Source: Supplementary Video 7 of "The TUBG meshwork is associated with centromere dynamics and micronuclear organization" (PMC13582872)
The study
The authors use live and fixed imaging, ChIP-seq and biochemistry in human cells to ask how TUBG, best known from the centrosome, relates to centromeres, the nucleus and micronuclei (small DNA-containing bodies separate from the main nucleus).

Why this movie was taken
It follows TUBG and the nuclear envelope in living cells with micronuclei; it goes with Fig. 9a. Cells are human U2OS osteosarcoma cells stably expressing an shRNA that lowers endogenous TUBG, plus shRNA-resistant TUBG-GFP (green) and Lamin B-mCherry (magenta, nuclear envelope marker). No drug treatment is stated for this movie. Airyscan Z-stacks (0.1 µm steps) were taken every 5 min and are described as shown as maximum intensity projections. Single panel, 55 frames; the two frames checked show no clock, scale bar or arrows, and it is not confirmed that each frame is one 5-min time point. Which body is the micronucleus of interest is not marked in those frames.

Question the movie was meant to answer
Where is TUBG relative to a micronucleus and its envelope, and does this change over time?

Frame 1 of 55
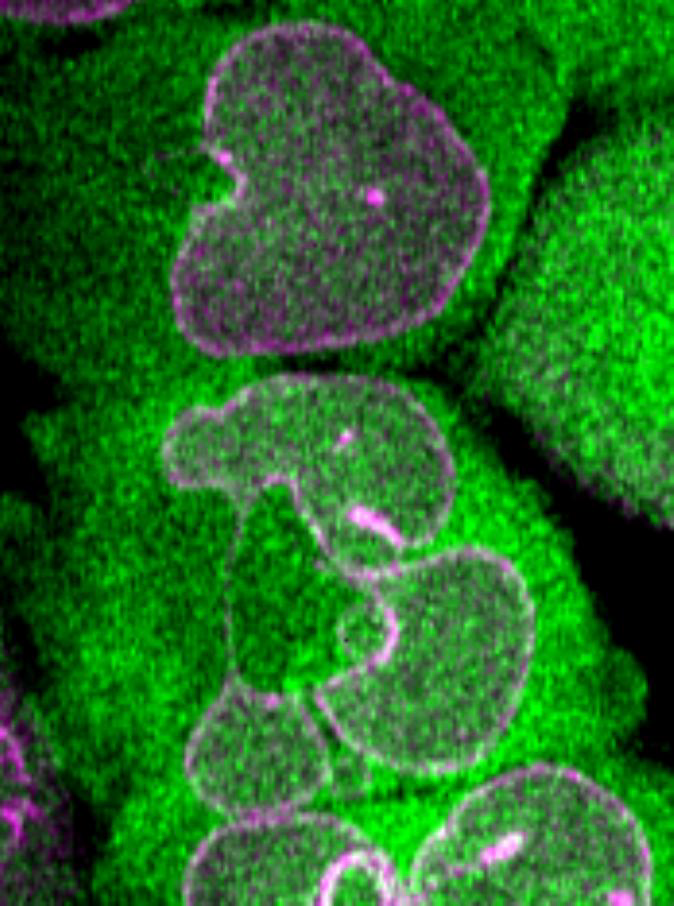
Most of these U2OS cells are in interphase, with closed nuclear envelopes, and the central one has packed its DNA into several compartments instead of one nucleus. The neighbour to its right is a rounded cell with diffuse Lamin B and no nuclear rim, so it is probably in mitosis. TUBG is best known for nucleating microtubules at the centrosome, but a pool also enters nuclei. Lamin B lines the inner nuclear membrane and so outlines each compartment. Micronuclei usually form when missegregated chromosomes acquire their own envelope, which in other studies is often lamin-poor and prone to rupture. The movie asks whether TUBG's position around such bodies changes as their envelopes do.

For now TUBG is highest in the cytoplasm of the central cell and lower and grainy inside its nuclei, with some signal along the Lamin B rims. A lobed nucleus, a kidney-shaped nucleus and a smaller rounded one surround a TUBG-poor area. A small Lamin B-ringed body, probably a micronucleus, sits in the kidney-shaped nucleus's notch; its TUBG is close to the nuclear level. Lamin B is dense where the two meet, probably because their envelopes are pressed together or folded, and thinner on the body's free side. A faint Lamin B strand borders the TUBG-poor area, which could be a weakly laminated compartment or enclosed cytoplasm. The bright bars inside nuclei are probably envelope folds. The single optical view cannot establish whether these compartments connect above or below.

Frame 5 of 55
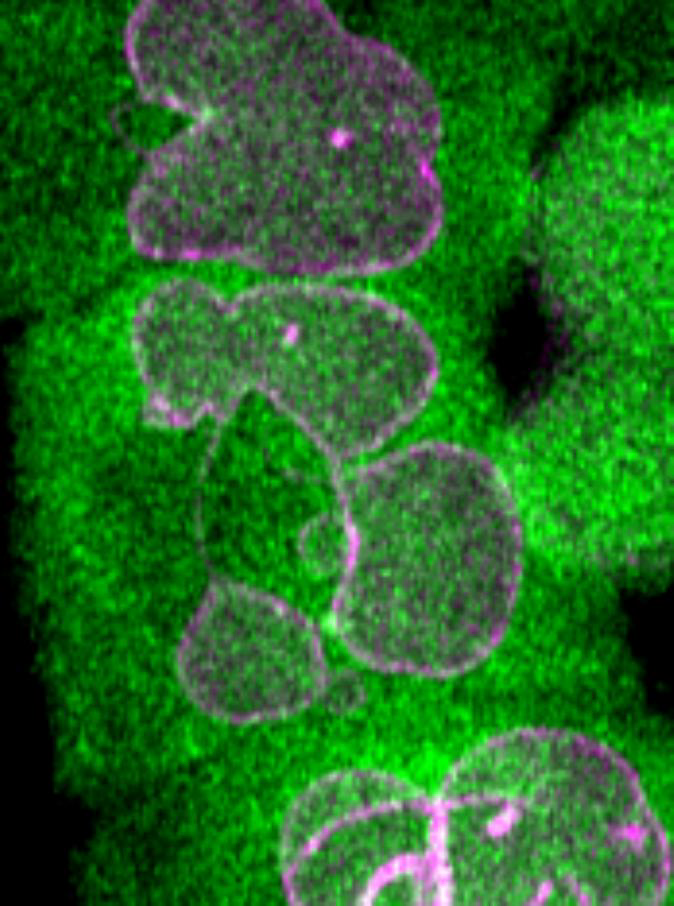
The rounded right-hand neighbour is starting to divide in two: it stays a single rimless body through frame 4, then in frame 5 a furrow cuts in at its middle and TUBG drops there. This is what cytokinesis looks like, with the Lamin B still dispersed through the cell rather than assembled on nuclei.

The central cell's compartments are being reshaped without visible fusion or loss of their envelopes, probably through cytoskeletal forces and pressure from neighbouring compartments. The lobed nucleus loses the Lamin B-dense fold at its lower end by frame 3, then draws back from the kidney-shaped nucleus, letting TUBG-containing cytoplasm between them. The kidney-shaped nucleus flattens its notch, mostly in the last step, so the probable micronucleus now bulges into the TUBG-poor area. It keeps its ring, with no obvious TUBG gain.

The faint Lamin B strand persists and bows outward, which favours a weakly laminated compartment over a passing fold. Yet the space lacks the nucleoplasmic Lamin B haze of the nuclei, so enclosed cytoplasm remains possible.

TUBG repeatedly concentrates at a spot near the small rounded nucleus, and at the tip of the upper cell's deepening nuclear notch, where a faint Lamin B loop appears. Centrosomes often occupy such indentations, but TUBG along a tangential envelope could look similar.

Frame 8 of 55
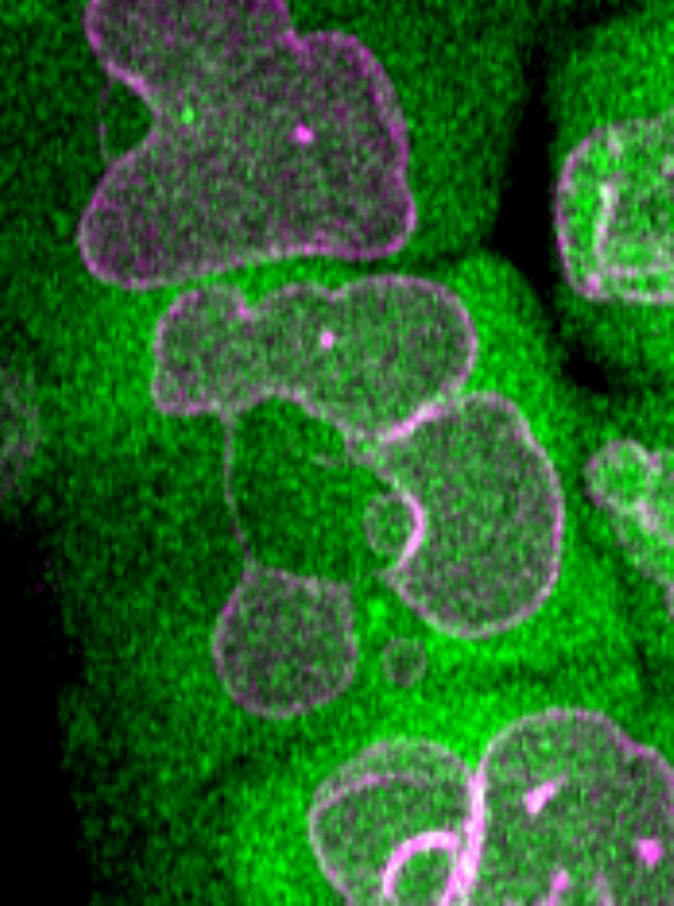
The right-hand neighbour has finished dividing, and its two daughters are rebuilding their nuclei. The furrow begun in frame 5 becomes a full gap between two rounded, TUBG-bright cells in frame 6, both with diffuse Lamin B and no clear rim. By frame 7 each daughter has folded, Lamin B-bounded compartments, clearer by frame 8, with TUBG still higher inside than in the cytoplasm around them. The lamina therefore reassembles within about two frames of cleavage. No spindle or chromosomes are marked, but one rimless cell cleaving into two that then gain rims makes nuclei merely coming into view unlikely.

In the central cell, the lobed and kidney-shaped nuclei press together again, and Lamin B densifies at their contact. The kidney-shaped nucleus re-cups the probable micronucleus, so its notch deforms reversibly. That micronucleus keeps its ring without TUBG enrichment. A second small Lamin B-ringed body, touching the small rounded nucleus at first, separates intact, with clearly less TUBG inside than the cytoplasm around it.

The upper cell's TUBG spot now lies within the nuclear outline, away from the notch tip. This weakens the tangential-envelope explanation and favours a discrete focus, perhaps a centrosome above or below the nucleus, though an intranuclear focus is possible.

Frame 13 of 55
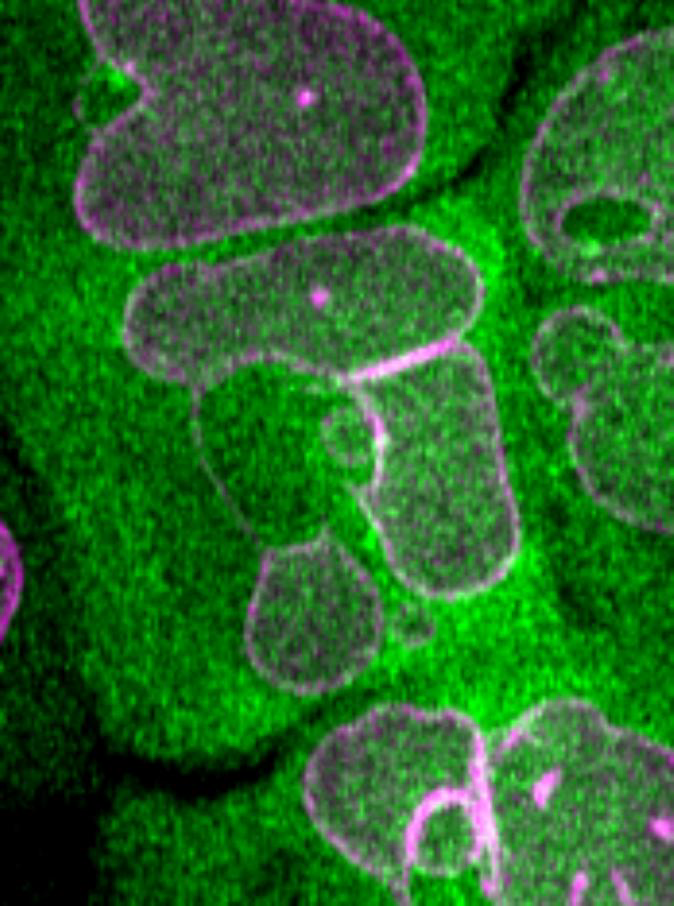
The daughters of the right-hand division are now expanding and smoothing their nuclei as they spread and close the gaps around them, as expected of early interphase. Their nuclear TUBG falls toward the level of the surrounding nuclei, perhaps through dilution, export or thinning of the cell. In the upper one, the Lamin B folds open by frame 10 into a widening, Lamin B-lined hole. It lacks nucleoplasmic Lamin B haze, so it is probably a cytoplasmic channel or deep invagination; a TUBG focus sits at its rim by frame 13.

In the central cell, the lobed nucleus loses its upper cleft, while its contact with the kidney-shaped nucleus lengthens into a straight, Lamin B-dense interface. They flatten against each other with no visible fusion. Both small bodies keep their rings without TUBG enrichment, and the second drifts back beside the small rounded nucleus.

The upper cell's TUBG focus returns to the notch tip from frame 9 and stays there, favouring a centrosome-like focus outside the nucleus over an intranuclear one.

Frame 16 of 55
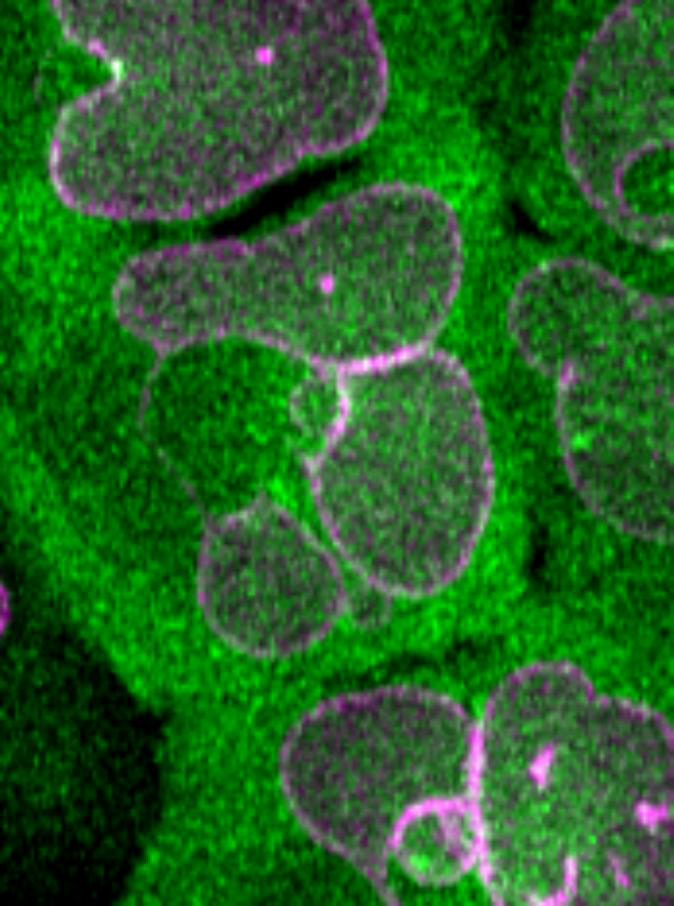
The central cell's compartments are still being remodelled mechanically, without visible fusion or rupture. The kidney-shaped nucleus rounds into an egg shape, while the lobed nucleus narrows at its waist and swells toward their shared contact, which shortens and curves but stays Lamin B-dense. The small rounded nucleus closes on the kidney-shaped one, squeezing out the cytoplasm between them and trapping the second small body. That body keeps its Lamin B ring at much the same strength, though less sharply in frame 16, and holds about two-thirds of the TUBG of the cytoplasm beside it, so squeezing has not opened it. The first micronucleus keeps its ring, wedged between both larger nuclei.

In the upper right neighbour, the TUBG focus moves from the hole's rim into its interior in frames 14 and 15, which supports a cytoplasmic channel, perhaps housing a centrosome. It is not seen in frame 16.

In the bottom cell, the Lamin B-ringed body in the nuclear notch shows more TUBG and an internal Lamin B patch in frame 16 only. This could be entry of TUBG or an envelope fold coming into view, so it needs later frames.

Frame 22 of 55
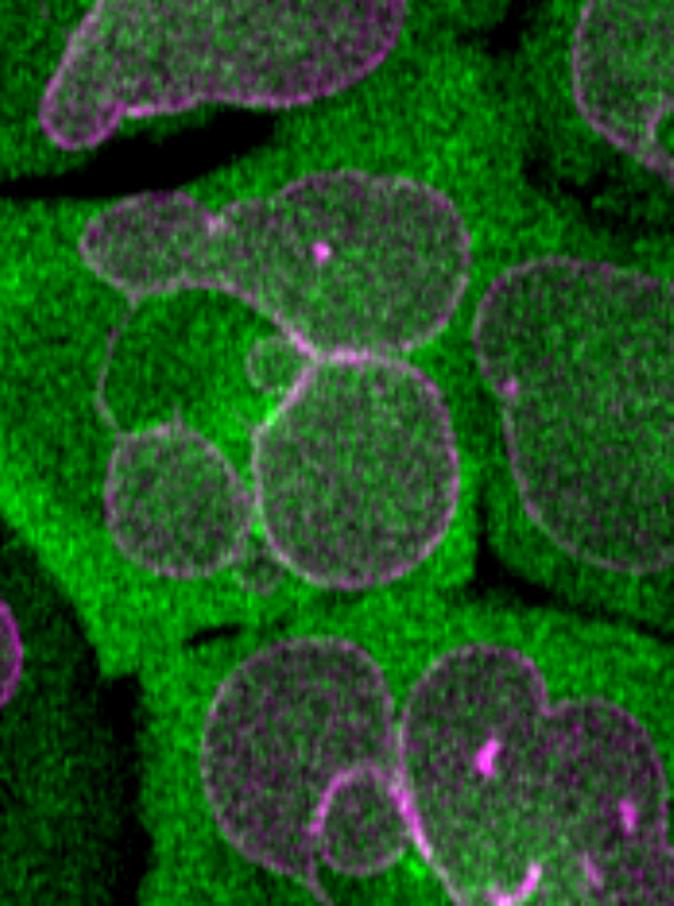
The central cell's nuclei are relaxing toward rounder shapes, probably as local confinement eases. The kidney-shaped nucleus becomes nearly circular, and its notch flattens, expelling the first micronucleus into the corner beside the lobed nucleus with its ring intact. The Lamin B-dense cup thins as they part, which fits two pressed envelopes better than permanent lamina thickening. In the bottom cell, the dense contact between the two large nuclei likewise thins and opens from its upper end, letting in cytoplasm.

The TUBG spot in the cytoplasmic cleft between the kidney-shaped and small rounded nuclei sharpens into a compact focus, clearest in frames 20 and 21. It is probably a centrosome, near the micronucleus but outside it.

The bottom cell's ringed body loses its internal Lamin B patch by frame 17 and its bright TUBG by frame 19, making lasting TUBG entry unlikely; nearby cytoplasm crossing the optical view could explain both. The second small body keeps its ring throughout and still holds less TUBG than the cytoplasm around it, so its envelope remains a working barrier.

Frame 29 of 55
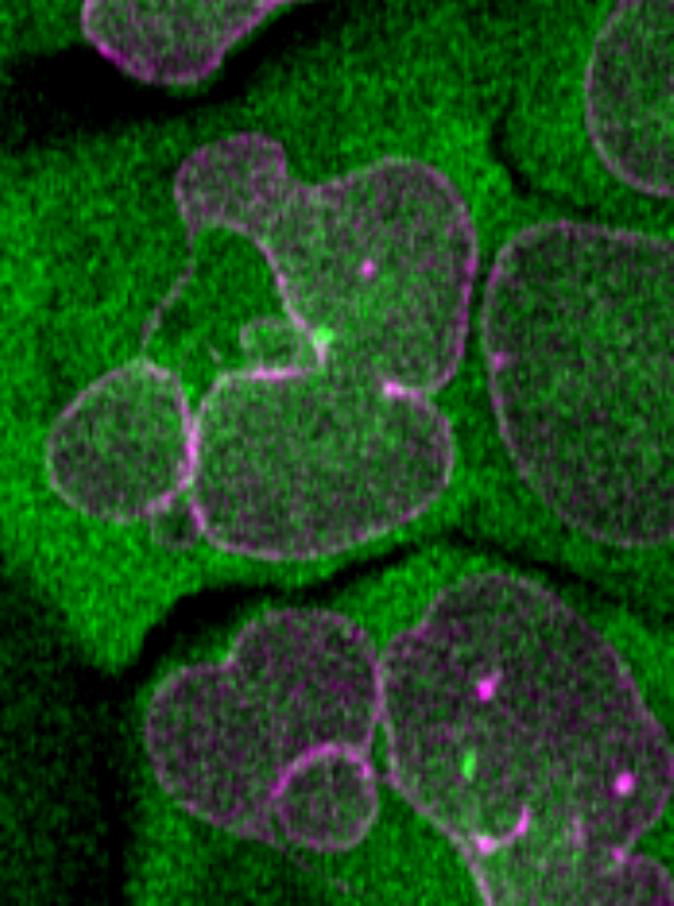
The central cell's lobed and formerly kidney-shaped nuclei now share one nucleoplasm in this optical view. Their Lamin B-dense partition first breaks at its micronucleus end in frames 23 and 24, then shortens to a stub at the opposite notch as the gap widens. They were probably lobes of one nucleus joined above or below, with a fold now opening; true fusion is less likely but possible. The small rounded nucleus presses in, and Lamin B densifies at that new contact.

A TUBG focus beside the first micronucleus settles at the apex of the notch between the lobes, clearest in frame 29. It is probably a centrosome, adjacent to the micronucleus rather than inside it. The micronucleus flattens but keeps its ring.

In the bottom cell, a TUBG focus moves from the cytoplasmic edge to within the right nucleus's outline from frame 25, becoming forked or elongated. No Lamin B surrounds it, so a centrosome over the nucleus and an intranuclear structure both remain possible.

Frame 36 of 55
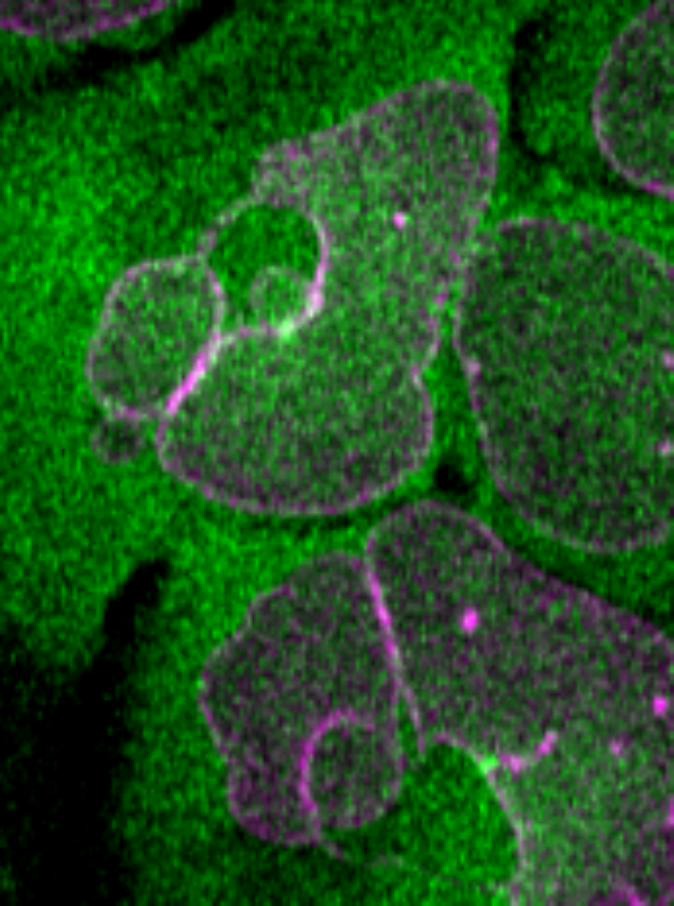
The central cell's two lobes have become one bent nucleus in this optical view. The remaining partition stub shrinks by frame 33 and flattens into a shallow outer indentation by frame 35, as expected of an opening fold. The small rounded nucleus swings inward, its contact staying Lamin B-dense. The faint Lamin B strand shortens but keeps both attachments as the TUBG-poor space rounds up; it could be a thin envelope bridge between the nuclei.

The first micronucleus rounds up with its ring intact. The neighbouring TUBG focus is strongest in frames 30 and 31, then becomes smaller and shifts along the micronucleus–nucleus contact, where TUBG also overlaps Lamin B. This is probably a centrosome moving through focus, though an envelope-associated TUBG pool is possible. The second body moves outward, intact.

In the bottom cell, the TUBG focus moves to the nuclear notch by frame 31 and remains at its rim, favouring a centrosome over an intranuclear structure. The large nuclei press together again, and Lamin B densifies along their straightened contact.

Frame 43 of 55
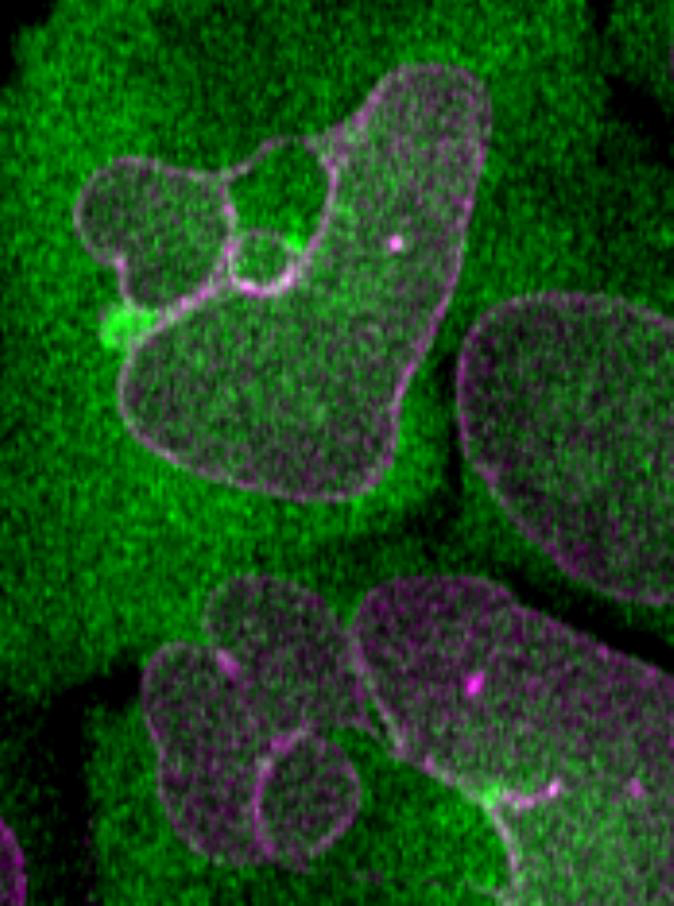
The second small body, outside the small rounded nucleus, fills with TUBG while its Lamin B ring is still there. Through frame 39 it is a closed compartment with about 0.6 to 0.7 of the TUBG in the cytoplasm beside it. In frame 40 TUBG enters, first on the side facing the nuclei. By frame 41 the inside holds about 1.8 times the cytoplasmic TUBG, and by frames 42 and 43 more than twice as much, yet a thin Lamin B ring, incomplete in places, can still be traced. The barrier has therefore probably failed locally, through a gap or membrane break, without the lamina coming apart. Leakage would only equalise TUBG, so the excess means something inside holds it, perhaps exposed chromatin: gamma-tubulin can form chromatin-associated complexes [PMC4118101], and the cytosolic sensor cGAS binds DNA in ruptured micronuclei [PMC8080619].

The first micronucleus keeps its ring while nestling into the main nucleus, where Lamin B densifies from frame 39. Its TUBG is only slightly above the nuclear level, and the neighbouring TUBG focus shifts to the side facing the space between the nuclei, so proximity to a focus alone does not fill a micronucleus.

In the bottom cell, the left nucleus folds into two lobes around a Lamin B-dense cleft that later shortens, and its contact with the right nucleus thins by frame 43.

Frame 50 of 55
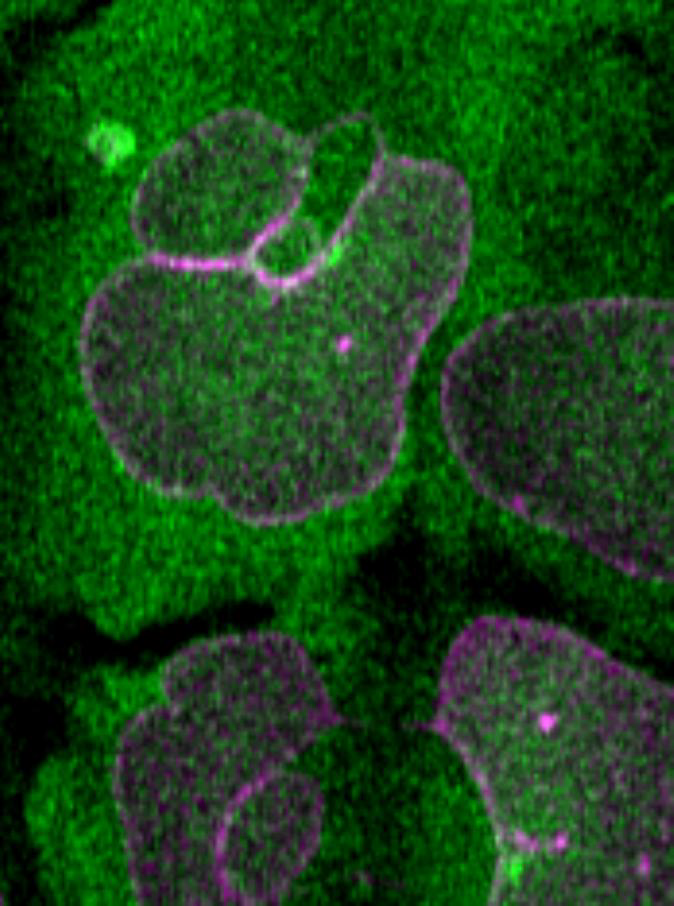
The second small body keeps about 1.4 to 1.9 times the TUBG of the cytoplasm around it, long after entry, which favours stable retention over transient leakage. Its Lamin B changes only now: a ring is still visible in frames 44 and 45, with a dim core in frame 45, but from about frame 46 it breaks up into irregular patches through the body. Filling therefore came before the lamina lost its order, as if the envelope collapsed onto its contents after its barrier failed. As the small rounded nucleus rounds up, the body slides along its outer surface, detaches by frame 48 and moves deeper into the cytoplasm. Its independent movement makes TUBG merely overlapping the nuclear rim unlikely, although neither DNA nor rupture itself is visible.

The first micronucleus shows no comparable filling. Its ring stays closed, faint on the free side in frame 49 but clear again in frame 50, while the neighbouring TUBG focus stays at the micronucleus–nucleus contact. The small nucleus and main nucleus press into a straighter, Lamin B-dense interface, narrowing the space between them, whose TUBG now matches or exceeds that of the cytoplasm nearby.

In the bottom cell, the left nucleus's cleft opens by frame 44 and the two large nuclei part. Their facing tips sharpen, and by frame 48 faint Lamin B beads extend from both tips into the gap, probably a thin envelope bridge. The TUBG focus briefly leaves the right nucleus's notch rim for the cytoplasm, then returns, supporting a centrosome outside the nucleus.

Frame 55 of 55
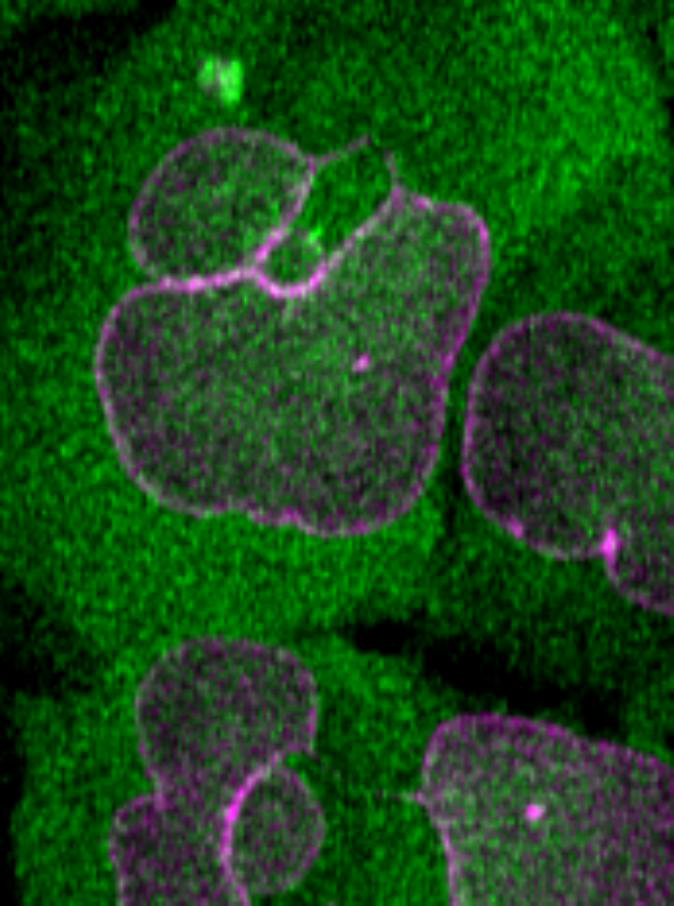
The TUBG-filled second body keeps about twice the cytoplasmic TUBG to the last frame. It brushes the small rounded nucleus around frame 52 and then moves away, still carrying its TUBG, so TUBG is probably bound there, on exposed chromatin or collapsed membrane. Lamin B is still present but as uneven patches through a lobed mass, brightest in frames 53 and 54, not a ring, as a crumpled lamina might look; rupture is still inferred.

The first micronucleus keeps its free-side ring in every frame. Its TUBG stays near the nuclear level even as the adjacent TUBG focus, probably the centrosome, shifts from the main-nucleus contact to its free side. Within this cell, then, TUBG gathers beside one micronucleus and inside the other, whose lamina is now disordered.

In the bottom cell, a beaded Lamin B thread runs between the two pointed tips, most continuous in frames 53 and 54, supporting an envelope bridge, possibly around trapped chromatin. The tips are farthest apart in frame 53 and slightly closer in frames 54 and 55, where pieces remain at both ends but the middle is not seen. The thread may have broken or left focus; it is not being stretched further at that moment.

